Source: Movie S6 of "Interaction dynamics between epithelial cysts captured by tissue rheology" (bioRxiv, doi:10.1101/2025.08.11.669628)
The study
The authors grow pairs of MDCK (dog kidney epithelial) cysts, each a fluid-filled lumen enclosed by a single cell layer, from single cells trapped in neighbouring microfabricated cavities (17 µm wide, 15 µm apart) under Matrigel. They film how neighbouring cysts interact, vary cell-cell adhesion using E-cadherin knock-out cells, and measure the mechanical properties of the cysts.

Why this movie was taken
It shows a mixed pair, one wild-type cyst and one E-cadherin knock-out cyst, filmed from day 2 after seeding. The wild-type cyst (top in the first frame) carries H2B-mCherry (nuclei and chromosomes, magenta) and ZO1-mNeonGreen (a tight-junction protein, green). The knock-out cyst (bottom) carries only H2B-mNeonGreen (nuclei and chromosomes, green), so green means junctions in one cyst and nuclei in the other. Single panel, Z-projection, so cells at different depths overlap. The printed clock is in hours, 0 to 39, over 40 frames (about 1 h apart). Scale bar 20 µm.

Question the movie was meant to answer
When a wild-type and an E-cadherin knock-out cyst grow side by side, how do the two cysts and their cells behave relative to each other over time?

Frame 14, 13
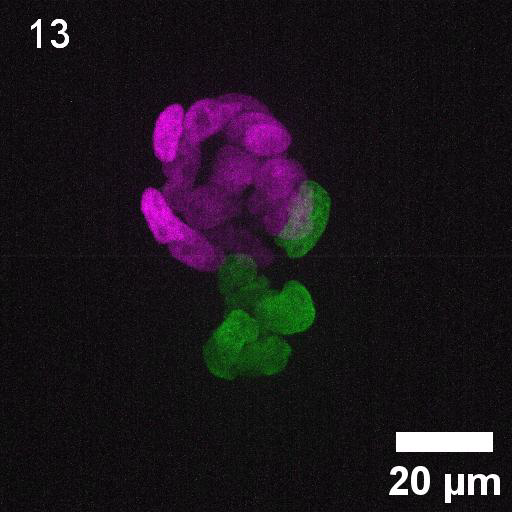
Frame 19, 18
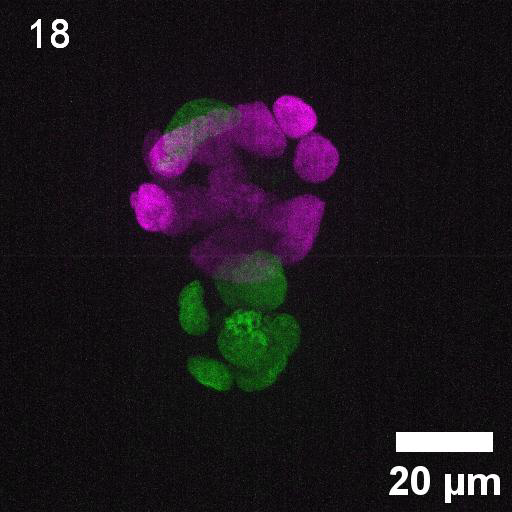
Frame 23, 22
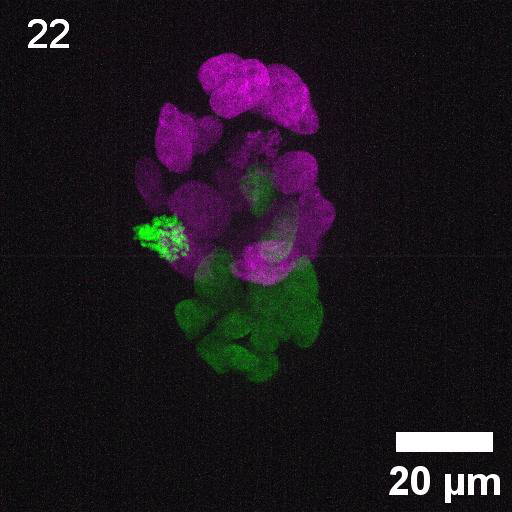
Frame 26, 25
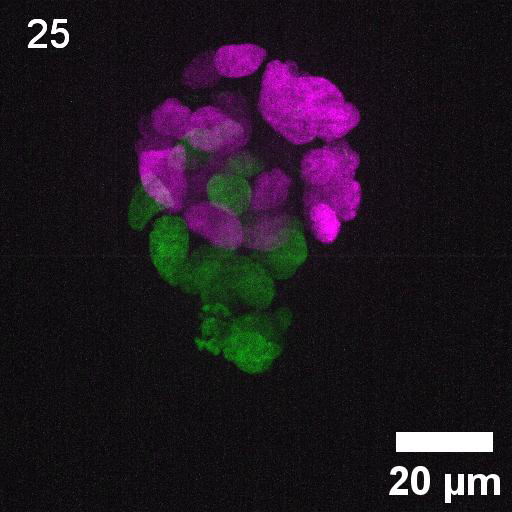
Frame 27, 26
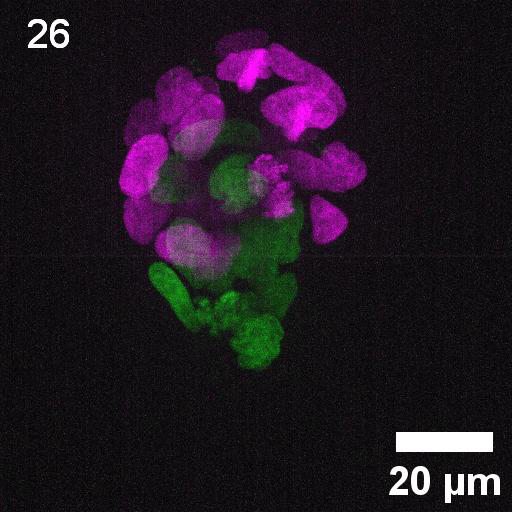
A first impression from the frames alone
One knock-out cell apparently circles the whole pair in one direction and returns to its own group. Seen: a knock-out nucleus appears at the contact site at clock 12, then on one flank (13-15), the far pole (16-17) and the opposite upper flank (18). A condensed knock-out chromatin mass then lies at that upper flank (20), lower flank (21-22), beside the knock-out group (23) and at its far end (24). Every step has the same rotational sense, and the path crosses the junction between cysts without stopping. Inference: if this is one cell, it rode the outer (basal/matrix) surface of both cysts and was never built into the wild-type wall. The notes describe the first 150 degrees and the later departure separately. Read as one circuit, the movement looks like surface patrolling and not invasion. Identity across clocks 18-20 is the weakest link.

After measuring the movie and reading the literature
Knock-out cell circles its neighbour, perhaps comes home
In one film of a normal and an E-cadherin-lacking cell cyst, one cell without E-cadherin travels round the edge of the normal cyst while the normal cells do not turn with it, condenses its chromosomes on the way, and probably ends up back beside its own group about 12 hours later.

This is one cell in one movie, and three things it needs could not be tested: depth, the basement membrane, and a second mixed pair. The test that could be run for an outside position was indecisive.

A mixed pair of MDCK cysts, one wild type and one lacking E-cadherin, grows side by side. At clock 12 one knock-out nucleus appears in the gap. Over six hours it passes along the right flank, over the far pole and down to the upper left of the wild-type cyst, 222 degrees, 6 of 6 steps in one sense. The wild-type cyst does not carry it. Two measures, each recovering imposed turns exactly, give total wild-type turns of about +8 and 0 degrees, although individual sectors scatter widely; one wild-type nucleus moves the other way. Seen: one cell moving against its neighbours. Not seen: what drives it.

The first reader feared the identity at clocks 18-20. That link is good: there is one green object on that side, it moves 3.6 um, and its area halves as its brightness nearly doubles. The weak links come later. The condensed mass jumps 24 and 23 um at clocks 22-23 and 23-24. It is the only strongly condensed knock-out object in 6 of 6 frames, but its signal is not constant, and a possible daughter nucleus sits nearby in frame 24. I give one cell throughout 0.7. It ends at the far end of its own group and is then lost, so a full circuit is not shown. Nor is the rotation strictly one way: at clock 19-20 it backs up 23 degrees, as does the wild-type pattern.

Patrolling of the outer surface is only partly supported. The nucleus extends beyond the wild-type edge at its own angle in 5 of 6 frames, but it stands out from wild-type control windows in only 2 of 6, both early. At clocks 17-18 it sits at the radius of the wild-type nuclei. It also stays condensed for at least five hours, during its three fastest steps; prolonged mitosis with loose attachment explains this at least as well as purposeful crawling.

The paper already reports the core event. Fig. S8E shows this cell to clock 20 and says it initiates engulfment by moving around the wild-type cyst. Main Figs 1-4 show no mixed pair. What is missing is the sequel. If the late links hold, this cell did not stay in an enveloping layer, though others later spread over the wild-type cyst. The nearest other work opened shows E-cadherin-deficient mammary cells moving to the basal side as motile clusters. Short-interval z-stacks with membrane and laminin markers in several mixed pairs would decide it.

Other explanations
(a) Passive carriage by a rotating WT cyst. For: epithelial cysts can rotate; setback at 20-21 matches WT (-28, -23 deg). Against: no coherent WT turn in frames 13-19 by two measures, nor in frames 22-25 (sector medians 14, -2, 2). 0.07 for the interphase leg.
(b) Carriage by the KO group in the last steps: best group turn is +48 deg at 23-24 and -14 deg at 24-25, with correlations of only 0.29 and 0.43, so undecided. 0.2 for those steps.
(c) Different cells before and after frame 23. For: 24.4 um jump; a brighter KO nucleus at (185,265) in frame 24 with 123k, about half the mass, could be a daughter. Against: one condensed object per frame, 228k then 216k, no condensing KO nucleus in frame 23, no sibling seen. 0.25-0.3 including the 24-25 link.
(d) Within the WT wall, swapping neighbours. For: frames 16-19 not distinguished from wall nuclei. Against: passing most of the wall in 6 h. 0.35 for part of the path.
(e) Dying cell. For: condensed >=5 h, small fragment in frame 24, dim clump in frame 26. Against: chromosome-like texture, no shrinkage over frames 20-24. 0.2.
(f) First step of engulfment (the authors' reading). For: later KO nuclei spread over the WT cyst; Fig. S8A-D. Against: this cell probably did not stay. Compatible with the motion; 0.5 as context.

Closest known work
Nearest: the source preprint (no PMC id; opened): same cell, moving round the WT cyst, read as start of engulfment. Nearest other paper opened: PMC6707221 (passages): E-cadherin-deficient mouse mammary cells extrude to the basal lamina and form motile clusters tumbling around each other. Same: E-cadherin loss, motile cells at the basal side. Differs: they leave their own duct, in vivo; no circuit round a separate cyst in the passages read.
PMC3925315 (opened, passages): E-cadherin-null ES cells envelop WT ES cells. Same: low-adhesion cells outside. Differs: aggregates, no single-cell circuit in passages read.
PMC4686989 (opened, passages): model of coherent rotation in confined epithelia, citing rotating mammary acini and rotating MDCK aggregates; basis of the rotation rival. Differs: cells turn together, here one turns against the rest.
PMC7788919 (abstract opening only, not opened): sorting of WT and E-cadherin-deficient ES cells.
Left as new: only the probable return after clock 20 and the condensed state while travelling, each in one cell. Ten searches gave no report of one cell circling a neighbouring cyst.

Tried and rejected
Outside position by edge comparison: above 90th-percentile WT controls in 2 of 6 frames, so it does not carry the claim. Passive WT rotation: no coherent turn by two methods, though sectors scatter widely. KO-group rotation as carrier: correlations too low to decide. Duplicate frames: none by the criterion. Extending the track past frame 25: 28k in frame 26, then 84-121k in frames 28-29, so an 11 h mitosis is not claimed. Chirality: three passages at most, two weak. Long mitosis as unique to this cell: strong-texture WT objects also recur at similar positions over frames 14-18. ZO1 as a lumen marker: barely visible after about frame 4.

